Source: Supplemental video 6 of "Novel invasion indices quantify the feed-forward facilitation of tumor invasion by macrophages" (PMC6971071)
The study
The authors develop a way to quantify invasion of tumour cell spheroids embedded in Matrigel from brightfield micrographs, and use it to ask how soluble factors from macrophages affect mouse lung carcinoma spheroids.

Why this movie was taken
It is a close view of part of the edge of one spheroid of LLC1 cells (mouse Lewis lung carcinoma) embedded in Matrigel and cultured in RCM, medium conditioned by Raw264.7 mouse macrophages. No macrophages were added to the culture. The RCM concentration is not stated for this movie. Imaging is transmitted light in greyscale, with no fluorescent marker; in such images cell-dense areas look dark and the gel brighter. Single panel. The printed clock (hh:mm:ss) runs from 48 to 96 h over 193 frames, about 15 min per frame; the methods state 30 min intervals for 72 h, so the exact interval is unsure. No scale bar is shown.

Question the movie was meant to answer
What do cells at the spheroid edge, and in the gel next to it, do over time in macrophage-conditioned medium?

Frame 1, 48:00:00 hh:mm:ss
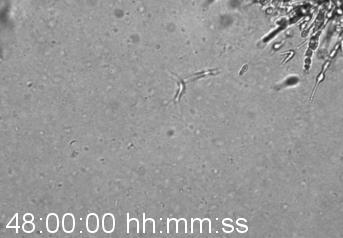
These are LLC1 carcinoma cells leaving a spheroid to invade Matrigel, a laminin- and collagen IV-rich gel that resembles basement membrane. In other systems, cells cross such a fine mesh by extending actin-driven protrusions, gripping the matrix through integrins, and either degrading it with proteases or squeezing through. They may go as cohesive strands, in which a leading cell can open a path for followers, or detach and move singly. No macrophages were added, so the cells in the gel should be tumour cells, exposed only to factors the macrophages secreted. The movie can show how the cells behave in that medium, but without a control it cannot say which behaviour the medium causes.

At 48 h invasion is already under way. The crowded spheroid margin sends radial strands outward: one is a file of rounded, beaded cell bodies, and another ends in a spindle-shaped cell whose long, thin process points into open gel, probably probing the matrix ahead. Beyond them lie separate cells, including a V-shaped one, a small oval one and, farthest out, a slender branched form that could be one cell or two touching. They probably detached earlier, though a connection out of focus is possible. Most of the gel is still unoccupied. A single frame cannot show who is moving.

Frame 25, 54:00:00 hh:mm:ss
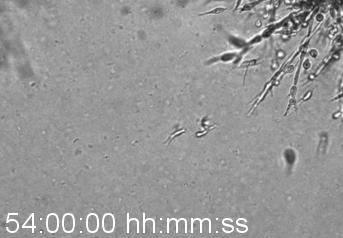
The spheroid margin is pushing outward, and free cells ahead of it are already multiplying. The far branched form proves to be two cells. One rounds into a smooth sphere at 49:00, shows two bodies at 49:15 and stretches into two end-to-end spindles by 50:00, one of which moves back toward the strands. The other rounds at 50:30 and is paired by 51:15. This fits mitosis, although no chromosomes are visible; other tumour lines also divide in a rounded form in Matrigel (PMC4872764). Processes return within about an hour.

By 54 h two long central strands with forked, tapering tips reach well beyond the earlier beaded file, and the upper strand has advanced and branched, probably by meeting an out-of-focus cell. Migration along shared tracks could lengthen strands this quickly, but the tracks are unproven and divisions inside strands cannot be resolved.

Near 50 h a spindle cell lies just ahead of a central strand; it appears joined at 51 h, a similar cell is separate at 52 h, and the strand looks continuous again by 53 h, suggesting loose, reversible contacts. A cell in another focal plane hesitates, then travels steadily outward after 51 h.

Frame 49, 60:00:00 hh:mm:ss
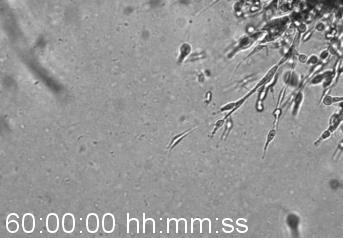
The central strand now lengthens partly by linking up with a cell already in the gel, showing that traffic between strands and free cells also runs inward. Two of the far cells, pressed together at 54 h, come apart between 55:00 and 55:30. The smaller stays rounded and drifts toward the upper strands; the other spreads into a three-pointed shape, is bridged to the strand tip by 56 h, and forms part of its forked front by 57 h. A third far cell stretches a long process toward them, seems to touch the strand near 57:30–58:00, then shortens by 60 h with little net movement. Contact alone therefore does not ensure recruitment; adhesion and actomyosin pulling probably decide.

Other strands are equally provisional. The second central strand thins to rounded cells at 56 h, then re-extends behind a spindle-shaped leader. The thick upper strand loses its leading cell at 56:00 and regains it by 56:15, then draws back, probably as protrusions lose grip.

Meanwhile, the out-of-focus single cell keeps moving away from the spheroid, more slowly after 56 h.

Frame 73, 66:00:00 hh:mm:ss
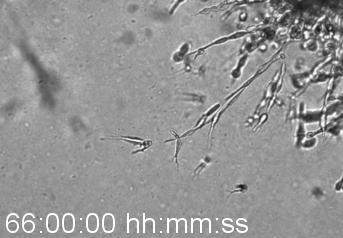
The strands are now releasing invaders as well as extending. The second central strand loses its leading cell between 60 and 61 h. That cell travels outward alone, one process in front, then slows after 63 h and turns sideways, while a follower takes over the tip. Leadership therefore looks interchangeable, probably because cell-cell adhesion yields to the leader's traction.

The main strand also hands a cell over. A side cell pulls away by 62 h, moves forward and lies across the tip by 64 h. The strand's tip cell meets the neighbour that earlier failed to join by 63:30, moves out onto it around 64:15, and has left the strand with it by 65:15.

Division enlarges the free population. A free cell near the upper strands rounds at 61:30 and is two-lobed by 62:00 and two bodies by 62:45; the cell beside it becomes a bright sphere by 63:00 and two equal bodies by 63:30. Both sequences fit mitosis, though chromosomes are not visible. A slender upper strand grows after 63 h and reaches the first of these pairs near 65 h, unless they differ in depth.

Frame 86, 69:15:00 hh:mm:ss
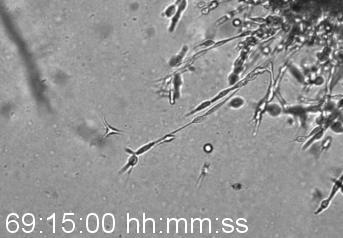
The central strand gains reach by reconnecting with free cells ahead, but recruitment is again selective. By 66:30 its tip meets the two free cells, and it recovers the one it had lost: its former tip cell stays attached, forming a forked front, while the older neighbour detaches by about 67:30, shortens and becomes a three-pointed star that barely advances. Its concave edges suggest contractile tension between several matrix anchors, with no protrusion winning. Behind the front, cell bodies fill the strand in a second file, probably followers using the leaders' track.

The strand also loses cells. A side-branch cell breaks free at 67:00–67:30, moves outward, touches a small cell by 68:15 and is a round, bright sphere by 69:15. It may be retracting, entering mitosis or dying. The cell crossing near the tip stretches back toward the upper strand and seems to leave, although a process withdrawn by a cell of the upper group could look the same.

Closer to the spheroid, the main strand appears to join its neighbour at the base, so strands may interconnect, unless they overlap in depth.

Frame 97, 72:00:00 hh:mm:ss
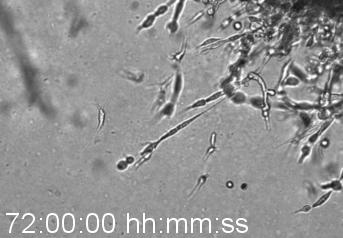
Division now reaches the main strand's own front. Its leading cell draws in its processes and forms a smooth sphere by 70:15. It then gives way to paired bodies by 71:00, and two round cells lie just ahead of the forked tip at 72:00. A small free cell follows almost the same timetable, dividing near 70:45 into two small bodies. This fits mitosis, in which cells loosen matrix grip and stiffen their cortex to round up, though no chromosomes are visible; leader positions also divide more often in breast carcinoma strands in collagen (PMC11348062). The bright sphere elongates at 70:00 and becomes two linked bodies by 70:45–71:00, arguing against death; it probably divided too, unless the second cell came from another depth.

Behind the tip, cell bodies bunch forward while the strand's base thins. The arched link to the neighbouring strand appears to break, leaving a hooked cell that briefly touches its neighbour with a short side process near 71:30. The three-pointed star becomes a spindle by 71:00, probably because one anchor gave way.

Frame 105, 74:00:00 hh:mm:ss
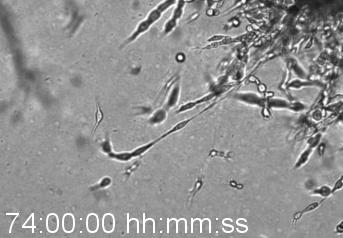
The main strand takes back one of the round cells ahead of it and loses others, so cells that have probably just divided seem to re-enter the invasion cycle within about two hours. The tip reaches the pair by 72:15. One round cell stands apart at 72:45–73:00, is bridged to the strand by 73:15, then becomes its hooked new front. Another cell, possibly its sister, trails from the fork until 73:15, separates by 73:45 and extends a process into open gel. This suggests that matrix grip and cell contacts return soon after division. The other round pair comes together by 72:45 instead of dispersing.

A spindle cell near the upper strands becomes a bright sphere between 73:15 and 73:45, probably entering mitosis, although retraction or death would look similar.

Beside the margin, a thick out-of-focus file of cells slides along the spheroid toward the main strand's base, and its rear seems to come free of the lower right strand by 73:45, suggesting collective detachment unless a link lies out of focus. The hooked cell crossing it shortens and beads. A slender cord from the spheroid now appears to meet the main strand's base.

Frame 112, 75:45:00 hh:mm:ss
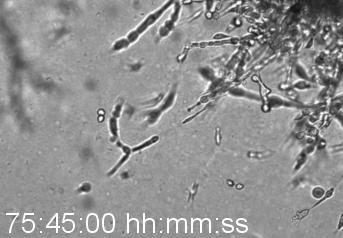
The main strand releases its whole front as a multicellular group, so invasion here includes collective detachment as well as single-cell escape. Its middle thins until about 75:15; by 75:30 the front's trailing end has drawn forward into a blunt tip, leaving a pointed stump on the spheroid side. Forward traction probably outpulled the rear contacts. The freed cells stay joined in three arms, one grown outward from the bend since 74:30.

Division continues ahead of the margin. The bright sphere near the upper strands becomes paired by 74:30, supporting mitosis over death. By 75:00 elongated cells in its place are joined to the upper strand, forming an angled tip, so daughters probably regain adhesion within half an hour. The former star-shaped cell rounds by 75:00 and is two bodies by 75:30, so its stalled migration did not prevent probable division.

The file that seemed to detach near the margin now reaches back with a thin rear process, so that separation was either temporary or only apparent.

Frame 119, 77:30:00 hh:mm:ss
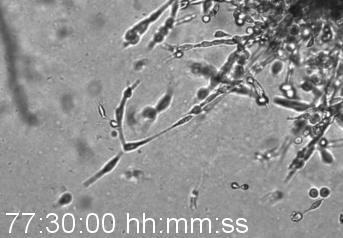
The main strand recaptures the group it had just released, so collective detachment here was reversible within about two hours. The stump pushes out a tapering process while the group's inner arm shortens; a thin bridge spans the gap by 77:00, and by 77:30 elongated cells lie along it, probably followers using the earlier track. The group's outermost cell now appears barely joined at the bend, so its own pull may soon free it.

Nearer the spheroid, the thick file beside the main strand's base parts by 76:30 and the gap widens, as if opposing traction overcame a cell contact.

Division is clearest near a spindle cell at the invasion's edge: a large sphere becomes two equal, smaller spheres by 77:00, as expected when one cell's volume is shared. The small pair beside the captured group elongates within about half an hour, and by 77:00 one of them seems to touch its arm, supporting rapid recovery of grip and adhesion after division.

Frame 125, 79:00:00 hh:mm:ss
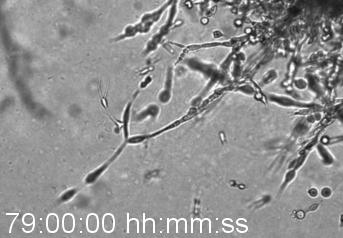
The recaptured front loses and regains its outer cell within about half an hour, showing how quickly a contact under tension can break and re-form. The outer cell separates from the bend by 77:45 as it reaches the free cell ahead; by 78:00 a thin link bridges the gap behind it, making one continuous file, but a gap opens in front by 78:15. Its body then moves outward on a long rear process attached to the bend. Cell bodies now line the repaired bridge, consistent with followers reinforcing it.

The inner arm sheds its tip cell, which separates, nearly rejoins at 78:30, then heads toward the upper strands. Near the margin, the parted thick file seems to close its gap around 78:15–78:30 and reopen it, unless depth overlap mimics contact.

A slender free cell below the main strand covers several body lengths and turns sharply, so single cells can migrate quickly without a strand.

The two equal spheres remain round two hours after probable division; rapid recovery of grip is therefore not universal.

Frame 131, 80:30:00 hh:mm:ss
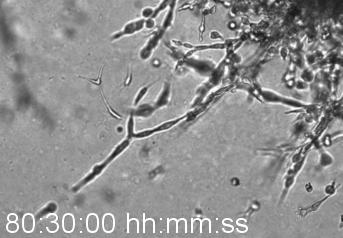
The main strand stays anchored because followers refill its stretched front. A body near the bend moves outward, and by 80:30 bodies line what had been a thin rear process. The free cell ahead touches the tip repeatedly, then rounds and moves off after 79:45. The inner arm again loses its tip cell by 80:30, while out-of-focus cells from the upper strand appear to meet the arm, perhaps only in overlap.

Contacts also form elsewhere. The slender free cell is linked to the lower right strand by a long process at 79:30, then draws back toward it, so it is probably being recaptured. Near the margin, a round cell moves into the thick file's gap, which appears closed by 80:15–80:30.

The probable sisters now diverge: one becomes small and ragged, possibly dying, while the other sits on an elongated cell and shows short processes. In the upper strand, two spheres flank the cord by 80:30, possibly after division.

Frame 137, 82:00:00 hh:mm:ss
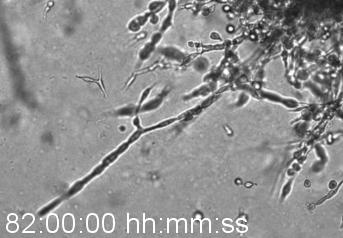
The main strand gains reach by recapturing the free cell ahead, the same cell that had touched it and moved off. A gap remains at 81:00; the free cell then stretches, meets the tip by 81:30 and stays joined, so this contact outlasts the earlier touches. Beaded bodies still line the nearly straight outer strand, consistent with followers supporting a file under tension. The inner arm's tip cell rounds with a trailing process by 81:30, then elongates and appears to rejoin.

Capture also occurs side-on: near the upper margin, a round cell held by a thin stalk is drawn onto a strand by 81:30, probably by actomyosin shortening of its process. Beyond it, free cells link into a new slender cord by 82:00.

The slender free cell's capture was temporary: it leaves the lower right strand by 81:45, shortens and moves away. Below it, the small pair born near 71 h overlaps as one outline until 80:45 and parts again by 81:30, so these probable sisters have stayed together for over ten hours without joining a strand.

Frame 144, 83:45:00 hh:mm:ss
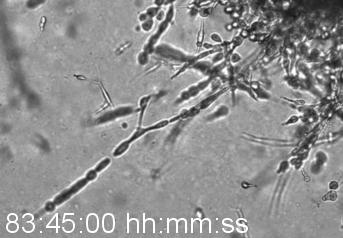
The main strand releases a file of several cells again, but this break is preceded by shortening and rounding of its cells rather than by outward pull. The leader draws back slightly and rounds by 83:15, and the file behind it becomes beaded. A gap opens beyond the bend between 83:30 and 83:45, with blunt ends on both sides, as if cortical tension overcame a weak cell contact; rounding of a strand cell before division could produce the same tension. The inner arm seems to part at 83:15 and is linked again by 83:30.

Withdrawal is common elsewhere. The thick file near the margin shortens toward the main strand's base, reopening its gap. The lower right strand's tip cell pulls back beside faint parallel lines, and a similar double line extends from that strand by 83:00. These could be hollow matrix tracks or thin processes. The slender free cell, last seen near that line's end at 82:30, may have stretched back to the strand or left focus.

The upper cord breaks up, and the small sister pair below presses together again.

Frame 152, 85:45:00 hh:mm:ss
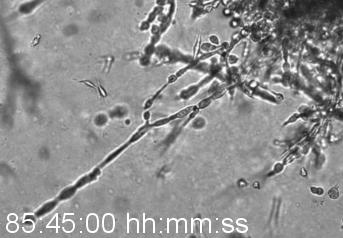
The main strand repairs its break within about 75 minutes, and a cell beside the break appears to divide while it is open. The stump's end cell swells into a smooth sphere by 84:00, widening the gap, and is two bodies by 84:30–84:45, as expected of mitosis. Rounding may therefore have pulled the weakened contact apart, although chromosomes are not visible. Meanwhile the freed file sends a thin process back; by 85:00 the outer of the two new bodies has tapered to meet it, and a stretched cell spans the repair by 85:45. A probable daughter thus helps heal the strand within about half an hour. A second round cell bulges from the freed file from 84:15.

Strands now also join each other. The upper strand's beaded tip extends to the inner arm by 85:30, apparently closing a loop with the main strand. Near the margin, a cell leaves the neighbouring group, reaches the thick file with its leading process by 85:00, and sits rounded at its end by 85:30.

The double line beside the lower right strand fragments, reconnects and shortens toward it, so it was more likely a slender cell or process than a hollow track. The parallel lines ahead of that strand's tip persist, still compatible with a track.

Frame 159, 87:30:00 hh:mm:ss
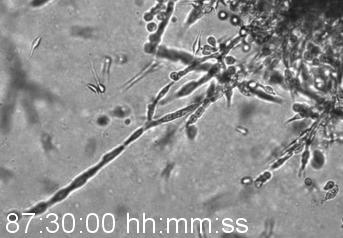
The spheroid's strands are now exchanging cells directly. The thick file near the margin, which had been withdrawing, sends its leading cell across the gap from 86:00. By 87:00 this cell touches the neighbouring group, and by 87:15 it has parted from its own file and stays with the new partner. Probably its new grip there outpulled the rear contact.

The lower right strand both releases and gathers cells. A slender cell leaves its side by 86:30, moves a short way into open gel, then shortens. Because this cell itself appears as two parallel lines, such lines are weaker evidence for hollow tracks than I suggested. The strand's tip reaches a small cell ahead by 86:45, but a two-lobed body seems to pinch off there by 87:30.

The main strand's repair holds. The round cell bulging from its outer part is replaced by two small bodies by 86:00, possibly after division, and both are drawn into the file by 86:30, after which bodies line it evenly. Its loop with the inner arm persists. Near its base a file of cells splays away as a side branch, while a thin process or cell extends outward from beside the upper cord.

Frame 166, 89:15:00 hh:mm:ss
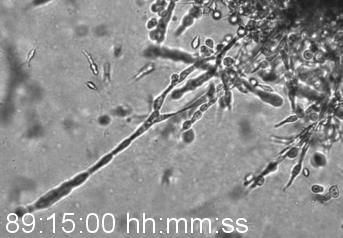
The spheroid's strands make another bridge, but this one fails. Beside the main strand's base, a cord of one or more cells stretches along the margin and reaches the lower right strand's group by 88:30. By 89:00 it has let go and become a short, blunt rod, then draws back toward its own base, suggesting that actomyosin recoil beat a weak new contact.

The lower right strand does gather cells. The slender cell that had left its side stretches back after 88:00, and by 88:30 a similar double line joins the strand, probably the same cell recaptured. The body pinching off at the tip is linked again, while a side branch lengthens into open gel.

The main strand keeps its loop, but cell bodies crowd its front while its original inner link thins, so followers have probably moved forward. The side branch near its base beads into rounded cells. Farther out, a free cell moves its body along its long process, leaving its neighbour by 89:00.

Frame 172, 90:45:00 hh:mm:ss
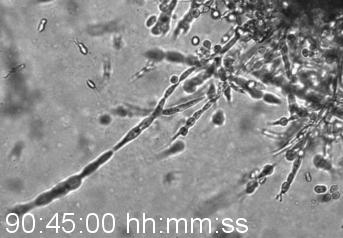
The main strand is refilling its inner link, so the thinning reported earlier was temporary. A body occupies it by 90:00 and lengthens, probably a follower moving out, although its spheroid-side end tapers and may be only loosely attached. Meanwhile the strand's tip draws back blunt from a cell ahead by 89:45, then reaches it again by 90:45, another brief contact.

The cord along the margin also tries again: it extends to the lower right group by 89:45 and retreats by 90:00, leaving what looks like a cell there. Its own end cell has pinched off by 90:45, so recoil seems to break contacts within the cord too.

Escape continues nearby. A round cell emerges from a short side branch by 90:00 and is free by 90:45. The lower right strand nearly loses its front as a small cluster around 90:00, but a thin thread joins them by 90:45. In contrast, the beaded side branch regrows a pointed leading process, so beading was not terminal. A bright spindle near the upper strand becomes spherical by 90:15, possibly entering mitosis.

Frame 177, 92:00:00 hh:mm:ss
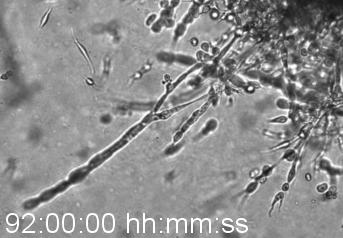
The cord along the margin hands its end over to the lower right group, so its repeated attempts did not all fail. The pinched-off cell spans the gap by 91:15; by 91:30 the cord has let go, and one or perhaps two cells are drawn into the new partner and round up by 92:00. Grip there probably outpulled the rear contact.

The lower right strand keeps its front cluster through a thin link, while its neighbouring tip advances behind a cell with two forward processes. The free round cell breaks symmetry, extending an outward process from 91:30 and then moving its body after it.

The main strand's tip draws back blunt as its constriction fills, probably by contraction and follower movement. The inner-link body has reached the junction, leaving a thin tether, which supports the follower reading. A round cell beside the strand becomes lobed by 92:00; blebbing, death and division are all possible. The cell that had rounded near the upper strand shrinks to a small body without visibly splitting, so retraction or death now fits better than mitosis.

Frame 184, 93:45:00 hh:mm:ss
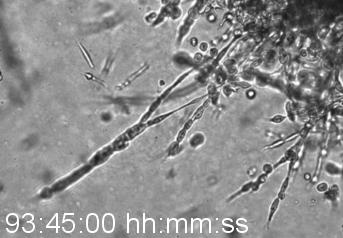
The main strand's outer part is shortening from both ends, probably because cortical contraction draws back a poorly gripping leader while followers keep arriving. Its tip cell almost pinches off at 92:30, but by 93:00 is a small knob still attached to a front that has withdrawn toward the spheroid. Meanwhile the junction shifts outward and bodies crowd into two side-by-side files just beyond it; the inner link stays a thin, intact tether. The out-of-focus cells of the upper strand also pull back, shortening to a rounded lump.

Retraction is not general. The lower right strand's leader gives up its two-process shape for a single process by 93:00 and advances, as expected when one protrusion wins the grip, and the neighbouring cluster sharpens its own front. Farther along the margin, a slender cord or process becomes distinct.

The lobed cell beside the main strand shrinks to a small dark body by 93:00, favouring death over division. The free cell that had polarised outward barely advances.

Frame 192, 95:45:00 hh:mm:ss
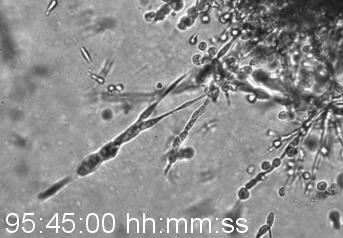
The main strand releases its leading cell, probably because the leader regains grip while the cells behind keep contracting. The knob at its tip extends outward from 94:00, parts by 95:00, and the front behind it withdraws and rounds into thick lobes. By 95:45 the freed cell is a spindle with a thin process pointing back, perhaps towards another recapture. The inner arm's spheroid-side end now tapers and looks loose, so the loop may be opening.

The lower right leader escapes as a small group: its connection to the strand breaks around 94:30, and the group advances steadily towards open gel. It sheds the small round cell at its rear by 95:15–95:30, while the cells in front stay joined, so the group itself is also fragile. The neighbouring strand nearly loses its front cell at 94:45, regains it by 95:00, then ends in a round cell, so similar breaks have different outcomes.

Farther out, a long tubular cell shortens from 94:00 and two small round bodies occupy its end by 95:45, suggesting division or contraction. A faint line remains where it lay, modest support for a matrix track.

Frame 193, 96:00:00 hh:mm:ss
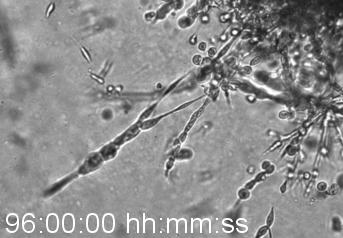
The main strand recaptures its freed leader within about an hour of release, as the rear process seen at 95:45 suggested. The strand's blunt front hardly moves, while the leader's outer tip draws back slightly and its body tapers rearward to close the gap, so the leader probably re-formed the contact itself.

Beside the margin, the strand ending in a round cell breaks in the same 15 minutes and frees its outer part as a small cluster. Its two round cells, previously spaced out, are now pressed together at the cluster's rear, and the side facing the spheroid ends in a tapered stump. This fits elastic or actomyosin recoil after a weak contact under tension gave way. On the adjacent branch, a round cell stretches into a spindle with an outward process, probably regaining matrix grip.

At 96 h the edge is still exchanging cells. Without a control, the movie cannot attribute this to macrophage factors.

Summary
LLC1 cells invade Matrigel as strands that continually exchange cells with one another and with a free, dividing population. Forward traction, cortical contraction, rounding for division and reversible cell contacts probably decide whether a strand extends, breaks or heals.

At 48 h the spheroid had short strands and a few separate cells. Rounding followed by paired bodies indicated probable divisions of free cells from 49–51 h and again at 61:30–63:30, and of the main strand's leader at 70:15–71:00. By 54–66 h strands were lengthening, linking with free cells and shedding leaders. The main strand released its multicellular front at 75:30 and was bridged to it by 77:00. It broke again at 83:45 beside a cell that then rounded and became two (84:00–84:45); one of these helped repair the strand by 85:00. By 85:30 it appeared to form a loop with the upper strand. From 87 h neighbouring strands passed cells to each other. After 92 h the main strand's outer part shortened and thickened; its leader left by 95:00 and was rejoined by 96:00. Other strands were still releasing groups.

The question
The movie answers the question clearly as description, but not as to cause. Edge cells form multicellular strands that advance, branch, retract, break and reconnect (compare 48:00, 72:00, 89:15 and 96:00). Cells in the gel migrate singly, probably divide (49:00–51:15, 63:00, 77:00), rejoin strands (81:30) or occasionally shrink as if dying (93:00). Invasion reaches much farther by 96 h, but not steadily: the main strand's tip lies farther out at 89:15 than at 96:00. Depth overlap leaves some contacts uncertain. This movie has no control. In the paper's companion movies, an LLC1 spheroid in complete medium enlarges with a compact, nodular edge and no radial strands up to 98 h, whereas one in RCM has strands by 26 h. That supports a link between the conditioned medium and strand invasion, from one spheroid each; it does not identify the factor, or show which contact behaviours the medium changes.

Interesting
1. Released cells and groups are often recaptured, sometimes after extending a rear process (77:00, 78:00, 85:00, 96:00). Detachment may therefore be a reversible state set by tension and adhesion. I am confident of the main-strand cycles, but not of the mechanism. Test with membrane and cadherin reporters in 3D, laser cutting and ROCK or myosin inhibition.

2. Probable divisions occur from the start, and daughters regain processes or contacts within about 0.25–2 h in several cases (49:30, 73:15, 75:00, 85:00), though one pair stayed round for over two hours. The 83:45 break lay beside a cell that then rounded and divided, so mitosis may both break and reseed strands. In other cells, mitosis weakens matrix adhesion but strengthens cell-cell adhesion (PMC10104879), so a break at that contact is not simply expected. I am fairly sure of the divisions, less sure of the link; test with a histone reporter, lineage tracking and a mitotic block.

3. Cells repeatedly follow the same paths, and a faint line remains where a tubular cell shortened (95:45). Invaders may leave matrix tracks that ease reinvasion. My confidence is low, because slender cells can also look like parallel lines. Test with fluorescent Matrigel, matrix-cleavage probes and protease inhibitors.

